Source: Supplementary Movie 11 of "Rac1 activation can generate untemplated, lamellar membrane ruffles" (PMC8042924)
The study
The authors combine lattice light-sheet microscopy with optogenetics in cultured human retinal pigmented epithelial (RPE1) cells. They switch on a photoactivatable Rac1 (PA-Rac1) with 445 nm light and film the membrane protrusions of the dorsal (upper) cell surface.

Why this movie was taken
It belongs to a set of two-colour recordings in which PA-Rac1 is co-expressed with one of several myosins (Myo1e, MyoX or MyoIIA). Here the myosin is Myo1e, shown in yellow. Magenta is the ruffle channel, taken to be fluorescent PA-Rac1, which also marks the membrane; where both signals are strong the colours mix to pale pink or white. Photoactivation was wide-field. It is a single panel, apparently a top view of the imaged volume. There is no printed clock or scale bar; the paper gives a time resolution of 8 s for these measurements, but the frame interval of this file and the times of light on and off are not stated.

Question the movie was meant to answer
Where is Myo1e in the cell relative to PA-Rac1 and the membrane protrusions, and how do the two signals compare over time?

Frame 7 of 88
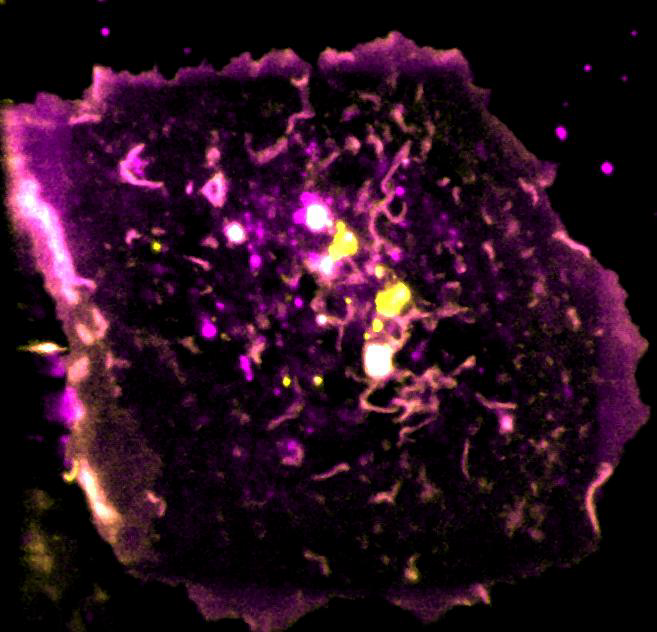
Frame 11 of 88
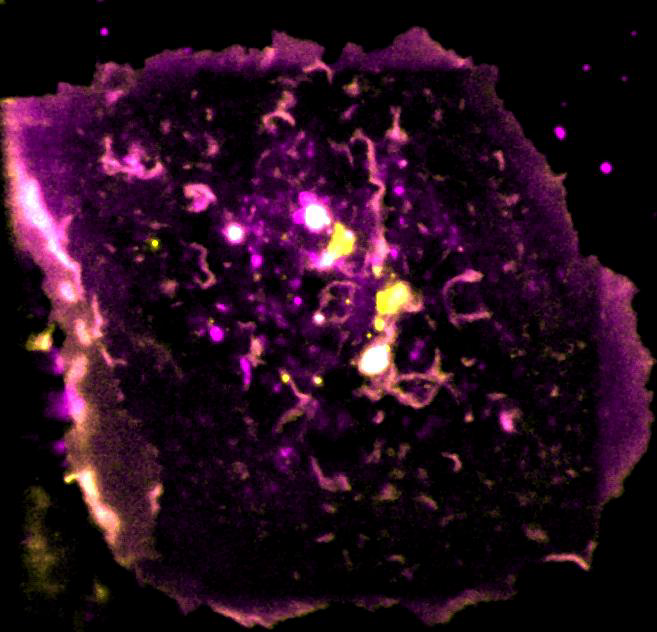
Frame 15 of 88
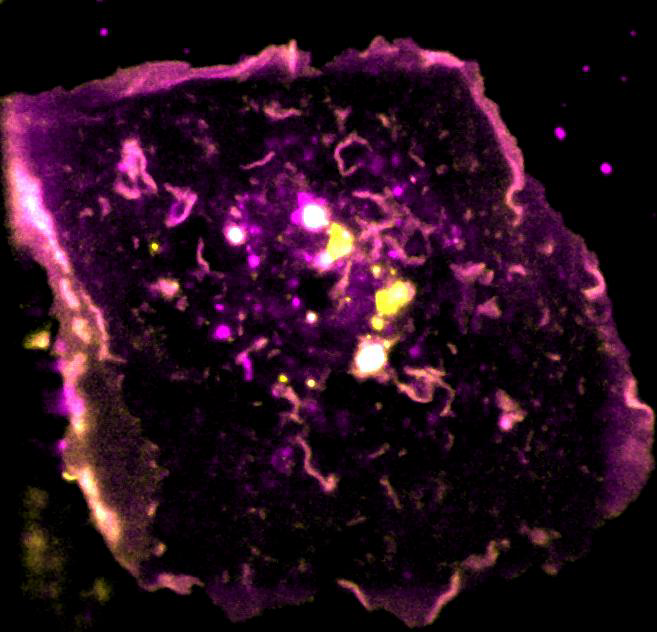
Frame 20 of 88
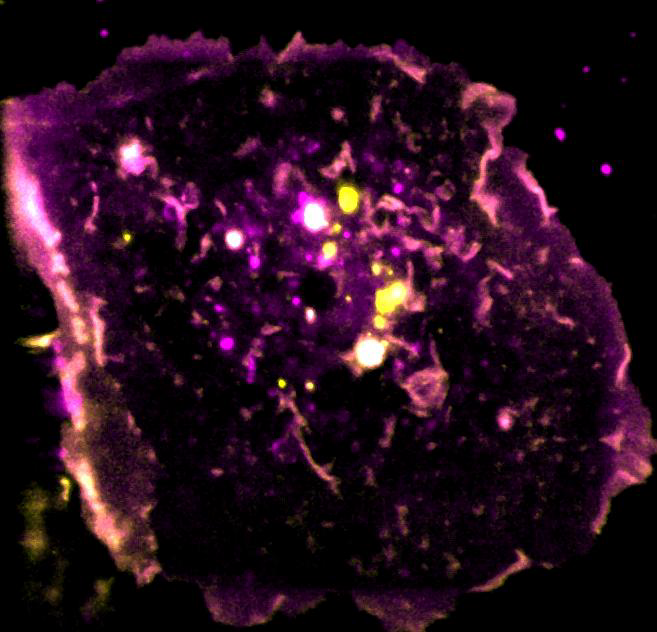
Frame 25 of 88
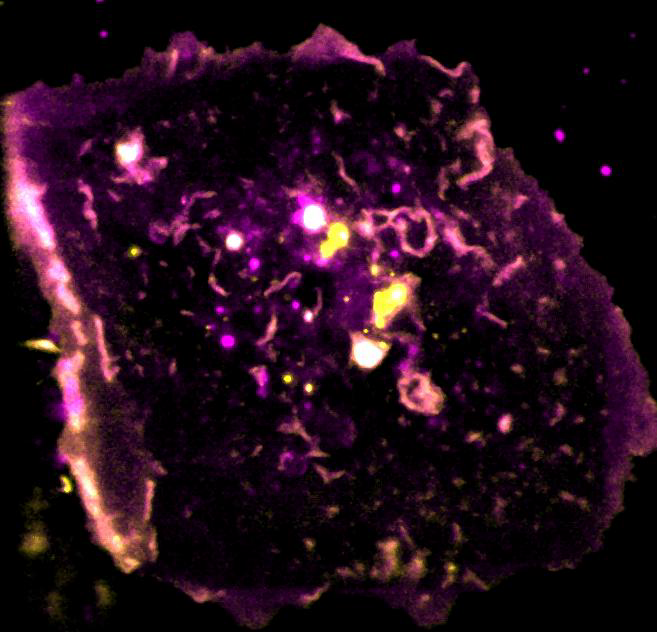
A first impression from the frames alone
A PA-Rac1-lined, Myo1e-poor vesicle appears to leave a ruffle that keeps its Myo1e. Seen: the ruffle wraps round a pocket. By about frame 15 PA-Rac1 outlines a dark-centred round body all the way round, while Myo1e stays strong only on the adjoining fold. The body then separates and fades by about frame 24. Inference: Myo1e is excluded from, or lost at, the membrane that seals, so its loss could mark cup closure. In frame 20 the body's free side has equally bright PA-Rac1 but much less Myo1e than nearby ruffles, which simple membrane stacking does not explain. This is one case only, and an open pocket is not excluded.

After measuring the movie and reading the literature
One-colour pocket on a two-colour membrane ruffle
In one event in one cell, a small dark-centred ring beside a folding ruffle is bright in one colour and nearly lacks the other, but nothing shows whether it is a sealed vesicle, and the paper's own panels disagree about which protein each colour is.

What cannot be tested comes first. Whether the body is sealed, whether actin is on it and which protein each channel really is would need the raw volume, a fluid or membrane marker and channel metadata. None is available. Everything below rests on one event in one cell.

One ruffle sheet curls into a C, and in frames 14-23 a dark-centred ring lies in its hollow. Magenta is continuous round it, whereas yellow stays on the fold and is nearly missing from the ring's free side. In frames 17-20 the free side has corrected magenta of 112-118 and yellow of 4-7; ruffle pixels of equal magenta have median yellow 76-88, and 2-4% are as low. Outside those four frames the deficit is less unusual: 7-26% in frames 12-16 and 6-17% in frames 21-25 are as low. The channels register within half a pixel. It was the strongest low-yellow track of 199 ring-like tracks, with no convincing second. The colour difference is real but exaggerated by a clipped yellow display.

A vesicle leaving the ruffle is not shown. The ring never clears the fold, and free-side yellow reads 44 at frame 24, where the fit is poor. How yellow comes to be missing is also open. The loop at frames 8-10 carried both colours. A yellow-poor lower-left sector exists by frame 13, which favours partition between sheet and pocket wall; but such pixels are only 5-8% of the bright area in frames 12-14, and the south side does lose yellow over frames 15-18, though magenta falls too. I put partition at 0.6 and loss at sealing at 0.2. Partition would be ordinary: Myo1e follows the actin belt and edge of phagocytic cups, and actin leaves forming macropinosomes before RAB5A arrives. Cups stay open while PA-Rac1 is on, but the light timing here is unknown.

Figure 5d is apparently this event near frame 15. Its grey panel labelled Myo1e shows the ring, and that labelled PA Rac1 only the hook, the reverse of the movie. The figure's merge sides with the movie caption, so swapped grey labels are likelier, but the protein lining the ring cannot be settled.

The paper reports colocalisation, and no passage I found mentions this difference. None of three other movies opened can test it. It remains a single two-channel mismatch at a folding ruffle, with an unproven vesicle and conflicting labels.

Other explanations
1) Myo1e lost at sealing (first reader): about 0.2. For: loop G-positive all round at frames 8-10; south/east G falls in frames 15-18; few G-poor bright pixels before frame 15. Against: lower-left sector already poor at frame 13; B falls too while the fold moves; no sealing time; G higher at frame 24. 2) Channel labels reversed (ring Myo1e-lined, PA-Rac1-poor): about 0.25, independent of the others. For: Fig. 5d, matched by eye to about frame 15, shows the closed ring in the grey panel labelled Myo1e and only the hook in that labelled PA Rac1. Against: the Fig. 5d merge and the movie caption agree that blue/magenta is PA-Rac1. 3) Open pocket or fold seen from above: about 0.5 for geometry. For: never clears the fold; projection only. Against: round dark centre for about 10 frames. 4) Clipped display plus local haze turning a modest difference into near absence: contributes; alone about 0.07, since matched ruffle pixels keep median G 76-88. 5) Misregistration or codec colour blur: under 0.03.

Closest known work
Nearest opened: PMC6425032 (passages read): Myo1e/f colocalise with the phagocytic actin belt and lead at the cup edge near closure; same enrichment at the protruding edge, but macrophage phagocytosis. Left as new: one RPE1 ruffle pocket where the two channels part. PMC8042924 (source, passages read): same cell and proteins; ruffle colocalisation only. PMC8236918 (passages read): actin at forming macropinosomes rises and falls before RAB5A; no Myo1e in passages found. PMC4179697 (passages read, reviewing Fujii 2013): cups stay unclosed while PA-Rac1 is on and close after light-off; light timing here unknown. PMC13142426 (preprint, passages read): Myo1e/f needed for efficient cup closure. PMC8355319 (passages read): macropinosome sealing by lattice light sheet, membrane and PI3K probes. PMC3863413 (passages read): Myo1e in lamellipodia and early adhesions. PMC7177449 (review, passages read): Myo1e/f at phagocytic cups. PMC7614961 (not opened; abstract opening only): Dictyostelium cup closure.

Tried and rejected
Misregistration, ring-wall saturation and duplicate frames rejected. First ring detector gave no output; second too permissive; the stricter one put this ring first, but its other low-ratio hits were mostly perinuclear spots, clump edges or ordinary ruffles. Comparison strips did not yield a clean closed ring that kept G with a followed fate, so there is no positive counter-case. Uncorrected ruffle comparison had a low-G tail (1st-10th percentile near zero in dim bins). Pixel count of G-poor bright area before frame 15 was 0-8%, against a strong early partition.

